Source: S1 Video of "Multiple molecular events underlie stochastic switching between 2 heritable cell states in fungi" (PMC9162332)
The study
The authors film single cells of the fungus Candida albicans in microfluidic traps to study how cells change between two heritable states, "white" and "opaque", in constant conditions. Changes between states are rare and unpredictable, so many traps are filmed and cell family trees are traced.

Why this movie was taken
It is part of the basic description of the single-cell assay. Cells came from white colonies and entered the trap from the right. The strain (a/Δ diploid) is homozygous for a Wor1-GFP fusion at the native locus. Green is Wor1-GFP, a nuclear transcription regulator known to be about 40 times more abundant in opaque than in white cells; grey is DIC. Established white cells are rounder, opaque cells slightly more elongated. The square blocks are the trap barrier. Medium flows at 25°C; images were taken every 12 min, 100× objective. The clock in the frames gives hours. No scale bar is stated. The movie is shown twice; the second time, tracked cells are labelled.

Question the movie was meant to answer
Does Wor1-GFP level change in any cells as the population grows, and if so when, in which cells, and with what cell shape?

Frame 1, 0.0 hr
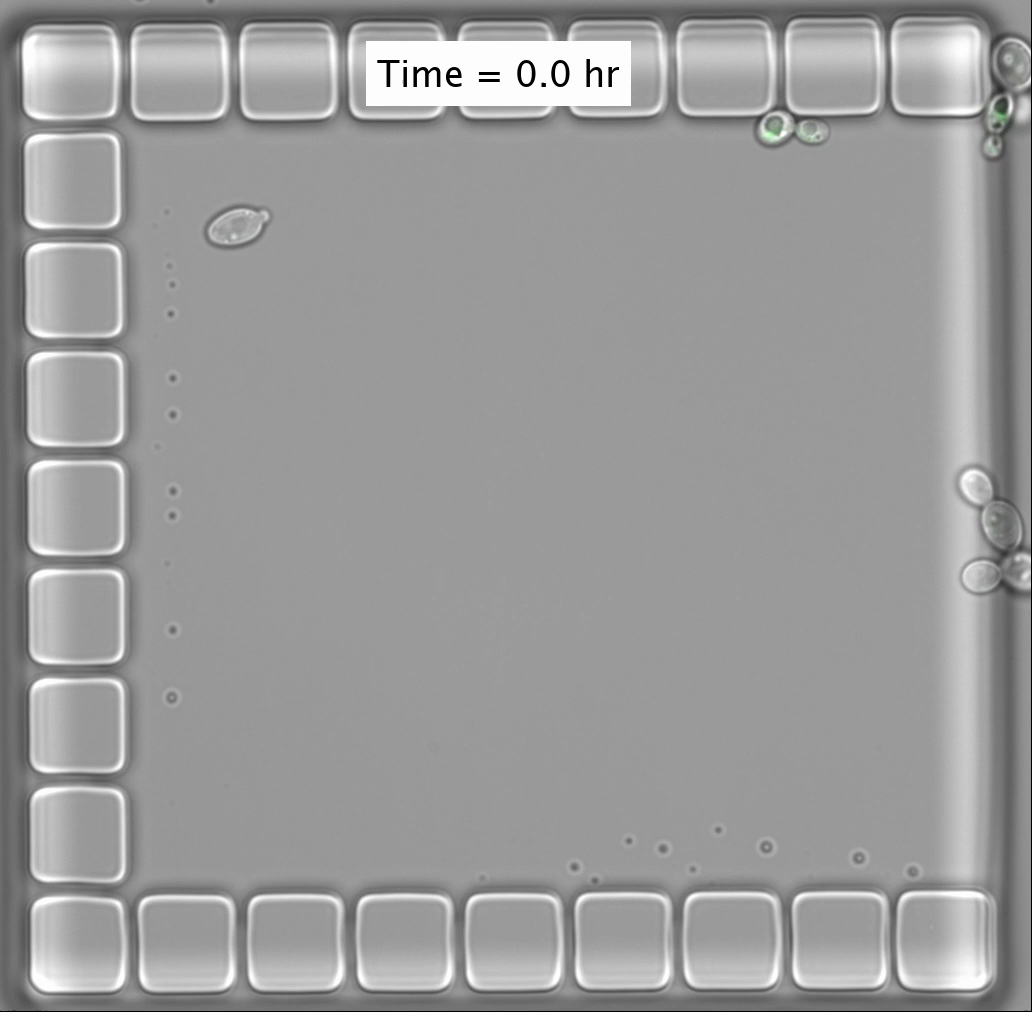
Candida albicans keeps two heritable cell states from one genome, and the transcription regulator Wor1 sits at the centre of that choice. From other work, Wor1 binds its own promoter and those of partner regulators. White cells hold it very low, while in opaque cells positive feedback keeps it high and both daughters inherit enough to stay opaque. Because every Wor1 molecule here carries GFP, a cell that crosses the feedback threshold should light up in its nucleus. Steady medium flow and temperature remove an obvious external trigger, so the trap tests whether a switch arises within a growing white family, and in which relatives.

The trap is at the founder stage, almost empty. One oval cell lies well inside, carrying a small bud, so it is already committed to a division cycle; it shows no clear Wor1-GFP, as expected for white, though its oval outline shows that shape alone is a weak guide to state. Other unlit budding cells sit at the open side. Two small mother-bud pairs, at the upper barrier and the entrance corner, do give signal, but it is patchy and pushed around clear, vacuole-like areas rather than filling a compact nucleus. That is probably autofluorescence from stressed or dying cells, although real Wor1-GFP cannot be excluded from one frame.

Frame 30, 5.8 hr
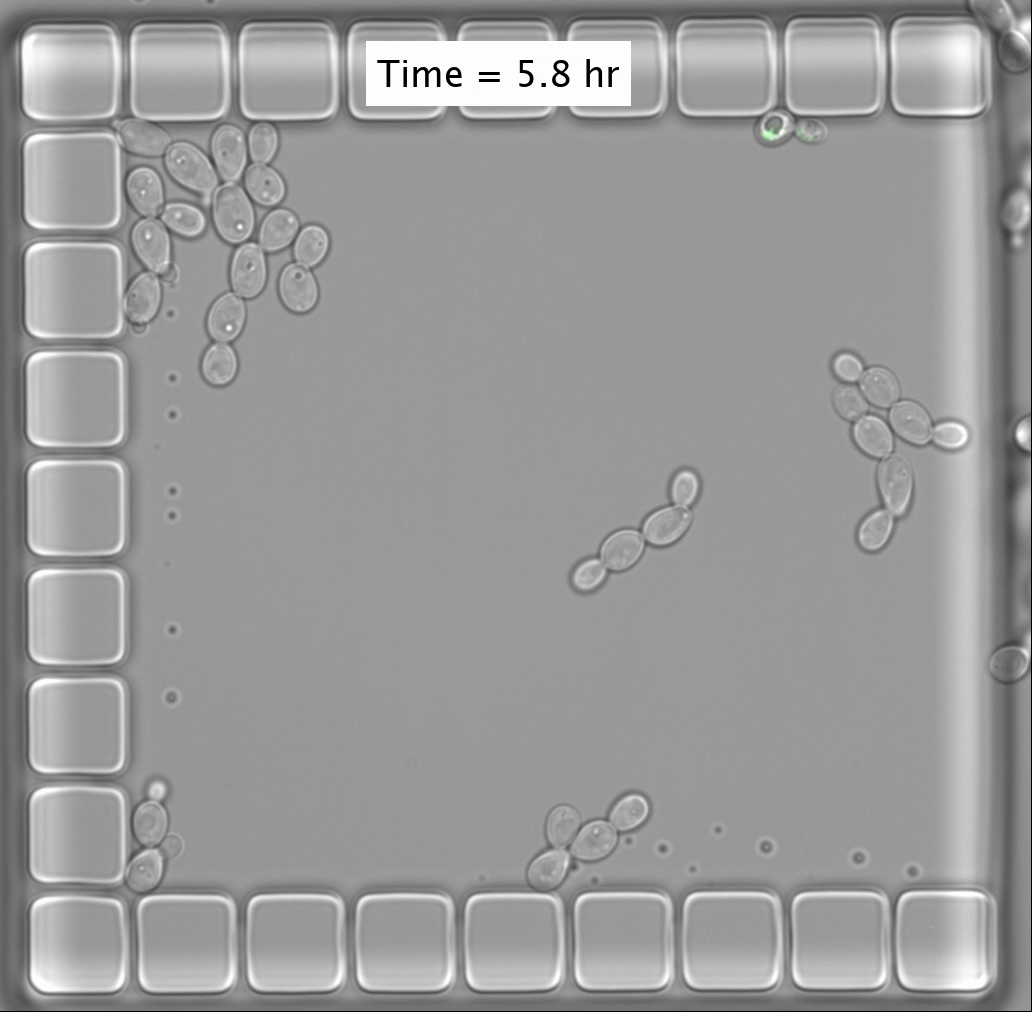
The white state is being copied faithfully through about three rounds of division. The lone budding founder has become a chained cluster of about 16 cells plus small buds, roughly one doubling every two hours, and none shows Wor1-GFP above background. Wor1 in these cells probably stays below the level its feedback loop needs, with growth and division diluting any small excess. By 2 hr the founder and its first daughter bud almost together, at the outer ends of the pair. The progeny then stay loosely joined, so neighbours are often close kin.

Flow also brings in unrelated unlit families, from the entrance to the lower barrier and far corner, so a later lit cell need not descend from this founder.

The lit pair at the upper barrier neither grows nor buds in 5.8 hr, and its signal stays patchy around a clear vacuole-like area. That strengthens the reading of autofluorescence in arrested or dying cells rather than an opaque state. The corner pair is gone by 4.8 hr, probably washed away.

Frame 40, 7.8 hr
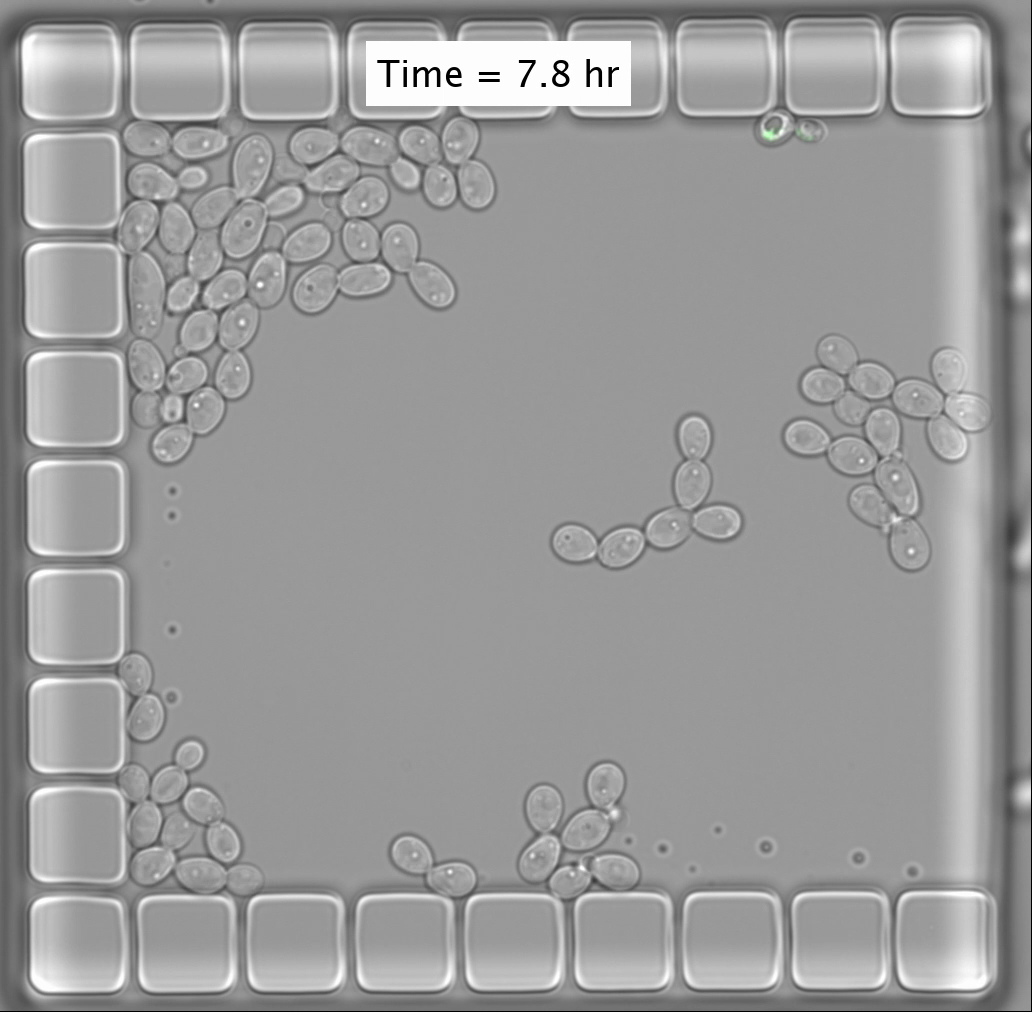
The white state passes through another round of division in several families at once, but the founder's family gives a first, brief hint of Wor1. In one ordinary oval, the founder's first granddaughter, faint Wor1-GFP patches appear at 6.2 hr, just before she starts a new bud, and are gone by 6.8 hr. A small rise that stays below the feedback threshold would behave like this, though a short stress signal could look similar. No other growing cell lights.

The founder's family spreads from about 16 cells to about 40 along the barriers, more than one doubling because buds already growing at 5.8 hr have become full-sized cells.

Near the entrance, mothers and their newest daughters start buds almost together around 6.4–6.8 hr. Daughters therefore pause little before dividing, which would keep diluting any small Wor1 excess. Cells also leave their families: the central chain loses an end cell and its bud between 6.8 and 7.0 hr, and the far lower corner gains cells faster than doubling explains, probably by receiving drifters.

Against the barrier, a daughter of the founder's second daughter lengthens from about 7.4 hr to roughly 1.6 times the usual cell length, unbudded and unlit, so its growth has run ahead of division without detectable Wor1. The lit pair still neither buds nor grows.

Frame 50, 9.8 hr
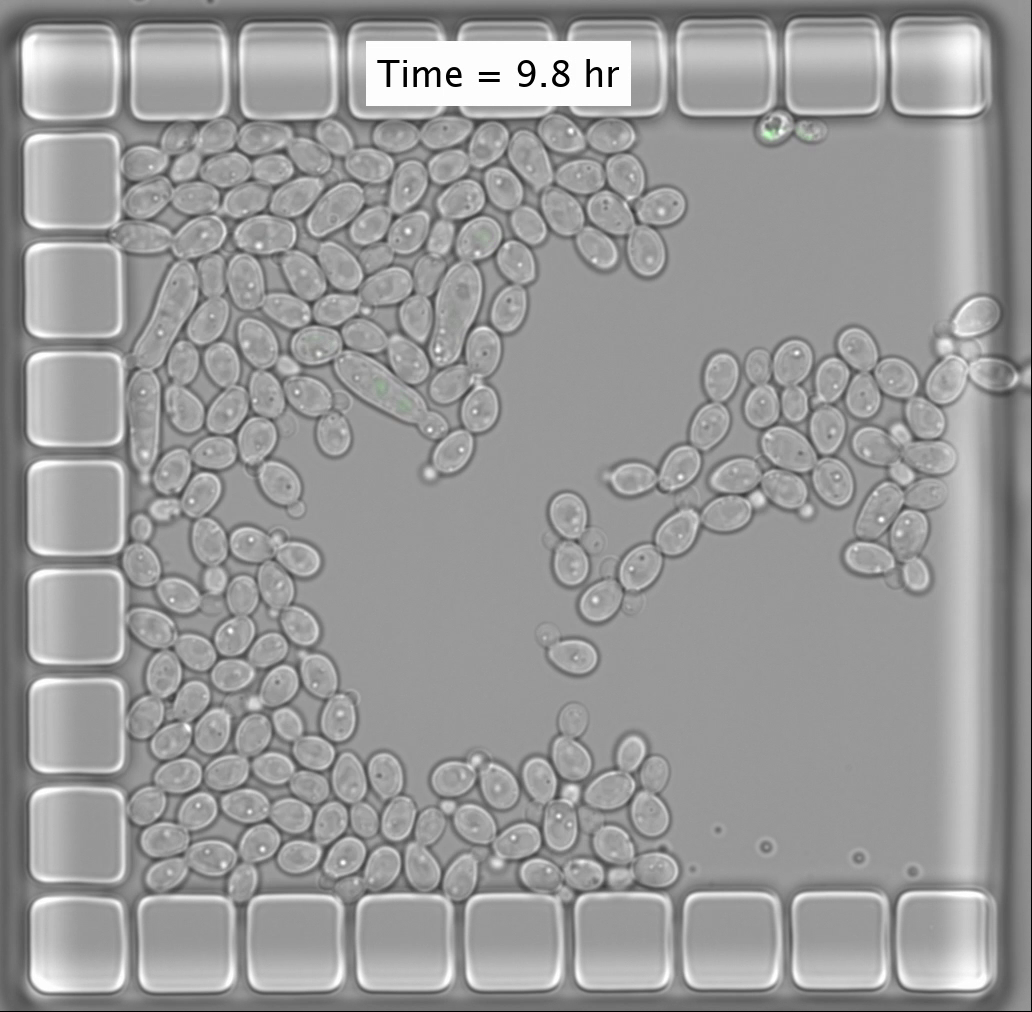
A few cells in the founder's family have left the ordinary white cycle, and faint Wor1-GFP now appears in several close relatives almost at once. The founder's second daughter, an oval at the barrier, comes first: its patch peaks near 9.0 hr, soon after a new bud emerges, and is gone by 9.6 hr, a second brief pulse like the one at 6.2 hr.

From 7.8 hr, two cells at the family's free edge, aunt and niece in the traced pedigree, keep lengthening while most neighbours bud. The aunt, a daughter of the cell that pulsed at 6.2 hr, shows clear faint signal from 9.4 hr, brightening to two patches by 9.8 hr as a small bud forms at her tip. The niece and the niece's rounder mother follow at 9.6 hr, and the aunt's own mother carries scattered traces. In the long cells elongation precedes clear signal, so either Wor1 is rising below detection, or a delayed division lets growth continue while Wor1 accumulates. The patches could be two nuclei, but autofluorescence remains possible.

The long cell at the barrier lengthens too and buds a second long cell, yet both stay dark. These cells exceed normal opaque elongation, suggesting a transitional or stressed form.

Other families keep budding as unlit ovals under the same medium, which argues against a trap-wide trigger.

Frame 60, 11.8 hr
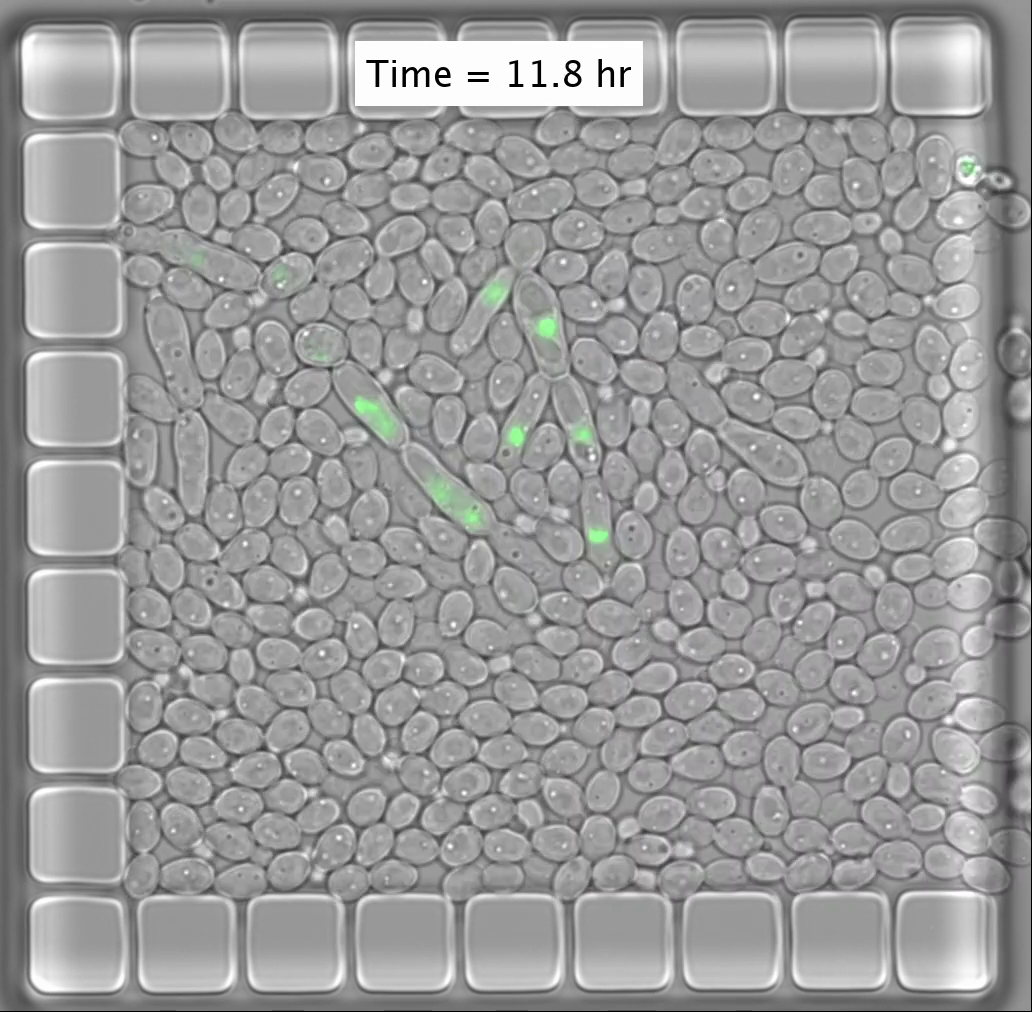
Several cells of the founder's family now switch toward opaque, and they pass high Wor1 to their offspring. Both elongated edge cells build up Wor1-GFP in compact, nucleus-sized bodies from 10.2 hr, so autofluorescence no longer explains them. Signal appears in each one's long bud by 10.4 hr, as expected when a nucleus divides across the neck. It then brightens through further budding: by 11.8 hr the upper cell, its daughter, a second bud and a granddaughter are all lit. Synthesis must therefore outpace dilution, as positive feedback predicts.

The upper cell's rounder mother lights early too, then loses most of her signal at 11.2–11.4 hr as her slender bud gains it, probably because the nucleus moved into the bud. The lower cell's mother keeps only faint scattered patches. The pedigree makes her the rounder cell's mother as well, so these near-simultaneous rises suggest a predisposition from a shared ancestor.

By the barrier, the oval that pulsed near 9.0 hr lights again from about 11.0 hr, as does its newer long daughter by 11.2 hr. Its older long daughter and that cell's own long bud stay dark, as do some toward the entrance, so elongation does not guarantee high Wor1. Crowding comes too late to have started the switch, and most of the packed trap remains white.

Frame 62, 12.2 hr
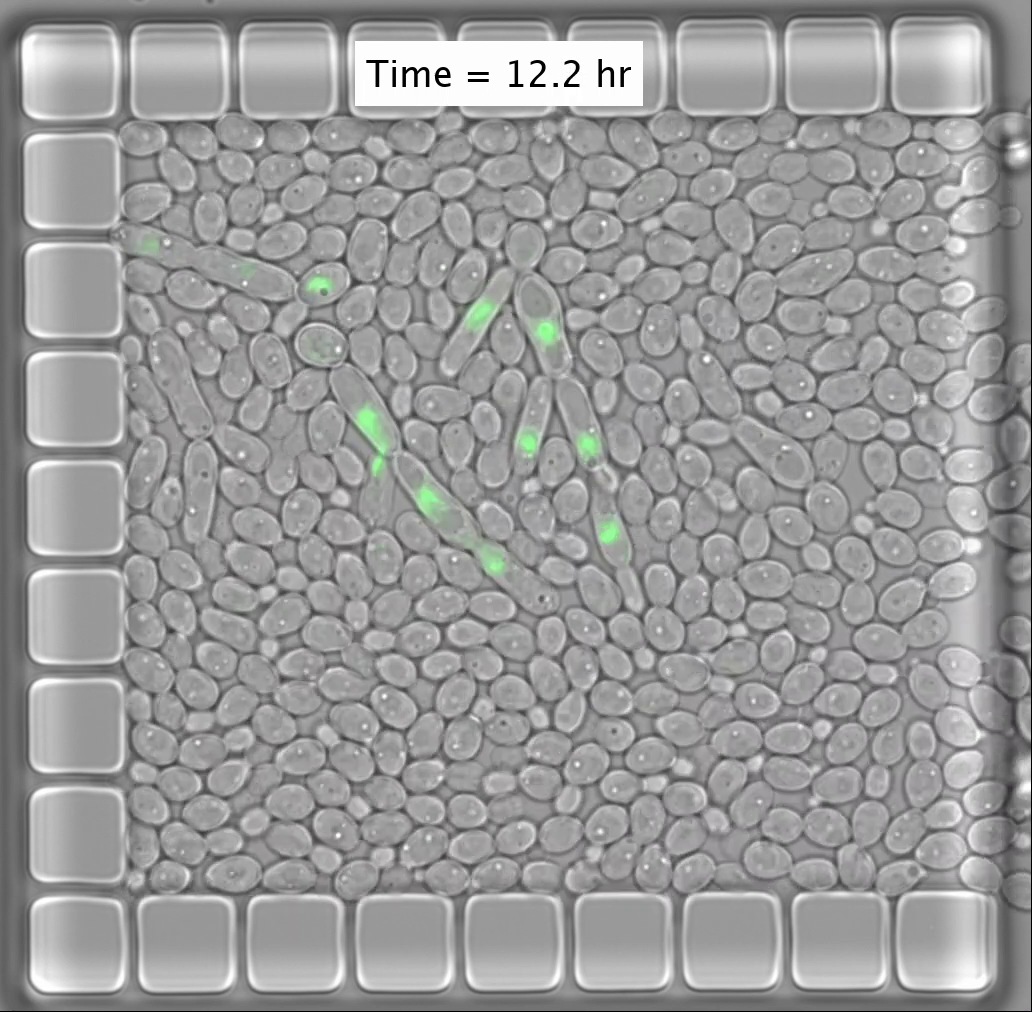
Switched cells now pass Wor1 on through nuclear division. In the lower lit chain, the older cell's Wor1-GFP stretches toward its neck at 12.0 hr, and by 12.2 hr it tapers through into a new side bud. Its daughter's diffuse signal resolves into two compact bodies, one beyond the neck in its own bud. Mother and daughter thus divide nearly together, and the bud receives Wor1 ready-made, which should help it stay above the feedback threshold. The cause of the diffuse phase is unclear: a stretched nucleus, brief protein release or focus could all give it.

By the barrier, one faint patch in the long pair becomes two, one per cell, probably another division at low Wor1. Their oval neighbour brightens sharply, so strong elongation is not required for high Wor1. In the other lit family, the granddaughter buds, so switching has not stopped growth.

Unlit elongated cells remain dark. The patchy lit cell at the entrance is gone by 12.0 hr, probably washed out.

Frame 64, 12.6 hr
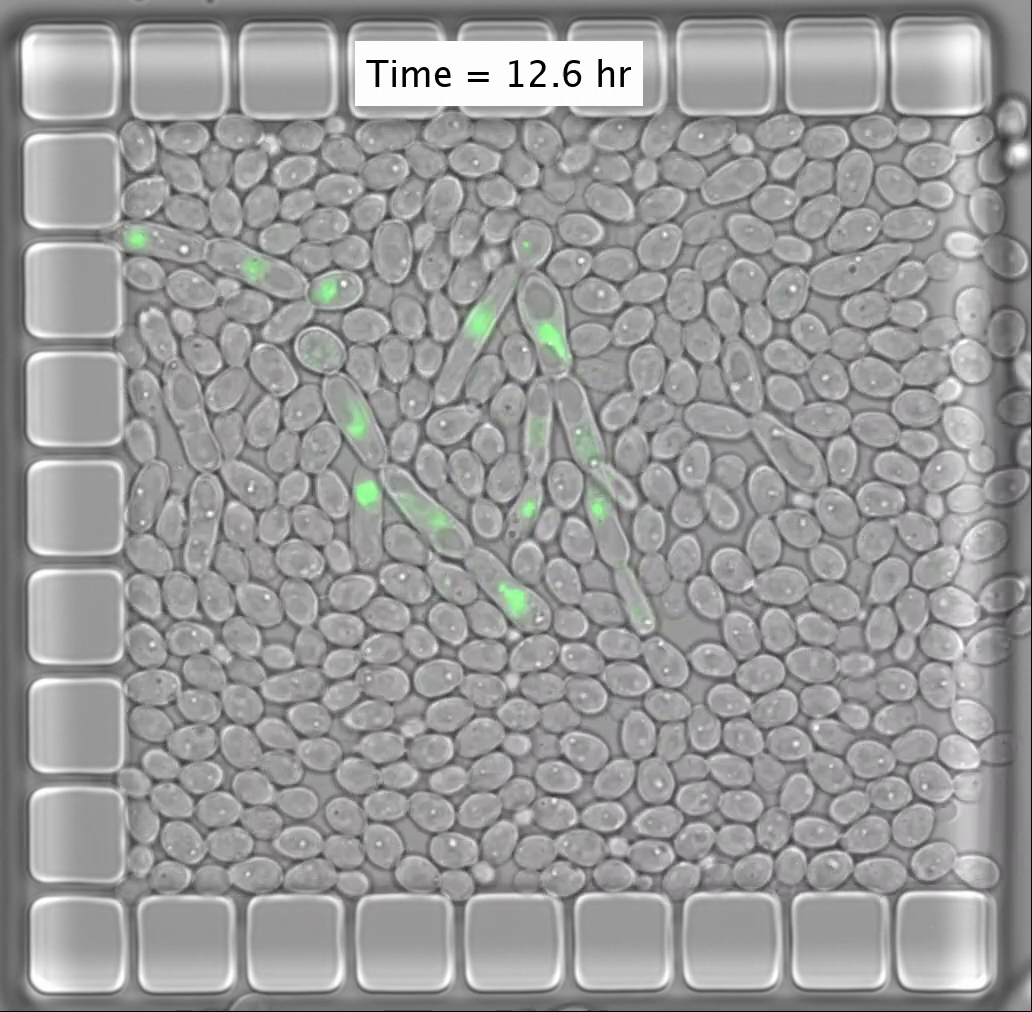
Nuclear division now sweeps through both lit families, spreading Wor1 into a new set of buds. In the lower chain both divisions resolve by 12.4 hr: the side bud holds a compact, separate nucleus, and the daughter and its bud one each.

The upper family follows. The granddaughter's bright nucleus dims at 12.4 hr as faint signal extends into its bud. By 12.6 hr the second bud has lost its compact body, leaving haze, while its own new bud holds a small lit one. The daughter's signal fades too, though its side bud is still dark. Dimming in several dividing cells makes focus alone unlikely; nuclear Wor1-GFP probably disperses during mitosis and is then reimported.

The rounder cell at the family's top regains a small spot, just after its bud's signal stretched back toward the neck. A nucleus may have divided in the bud and sent one half home.

The long pair by the barrier brightens in both cells, suggesting Wor1 is still accumulating. Other elongated cells stay dark.

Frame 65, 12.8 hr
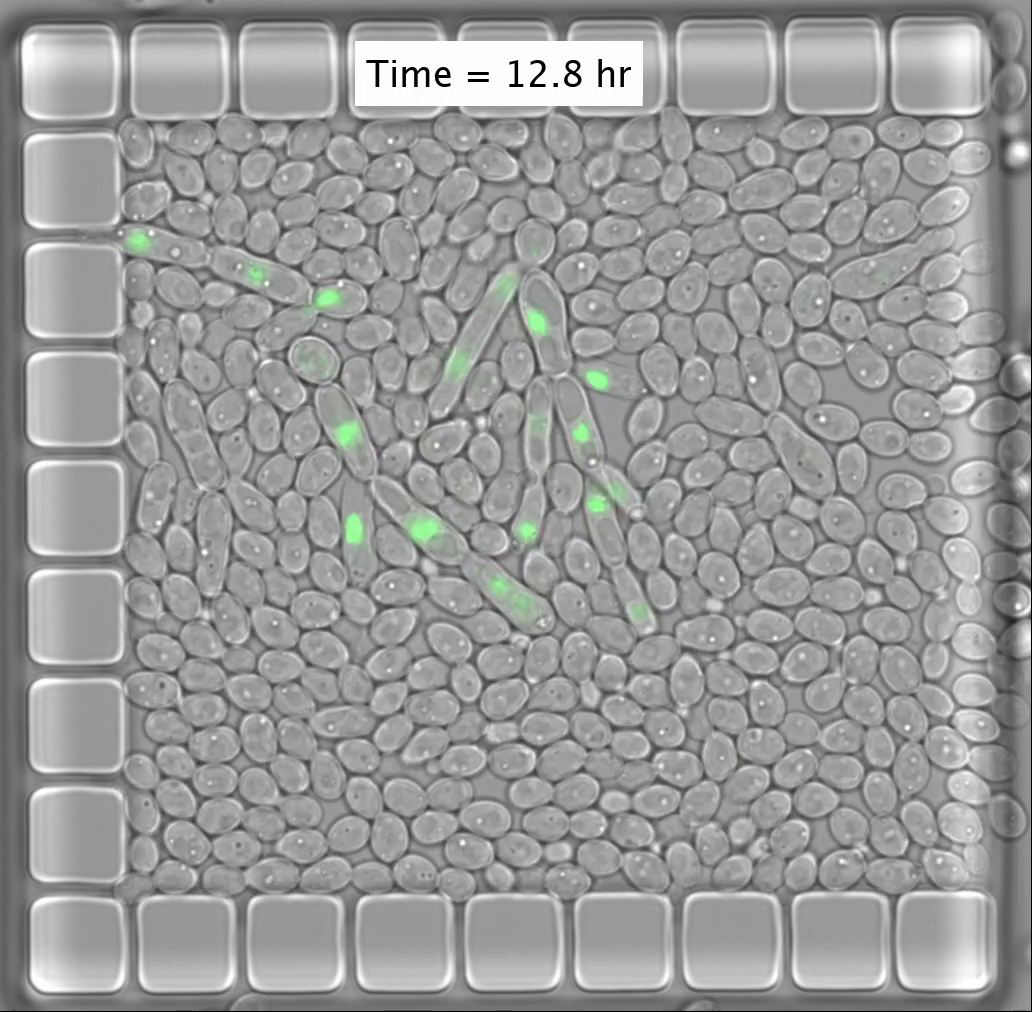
Wor1 is being repacked into nuclei in cells that have just divided, while the upper family hands it to new buds. The upper cell's nucleus, tapering toward its neck at 12.6 hr, resolves into a compact body back in the mother and another in a side bud. Its daughter's haze condenses to a compact body as that cell's side bud lights faintly, and the lower chain's middle cell also regains a bright nucleus. This supports reimport after mitosis, though the second bud remains hazy.

The lower chain's end cell breaks the pattern, going from one bright body to two dim patches with no visible bud. A second mitosis so soon seems unlikely; nuclear distortion or movement out of focus may explain it.

The slender bud's single body becomes two, one near the neck, while the rounder mother's small spot fades. The division I inferred earlier is therefore probably happening only now.

Near the entrance, one dark elongated cell shows a trace of signal, still near background.

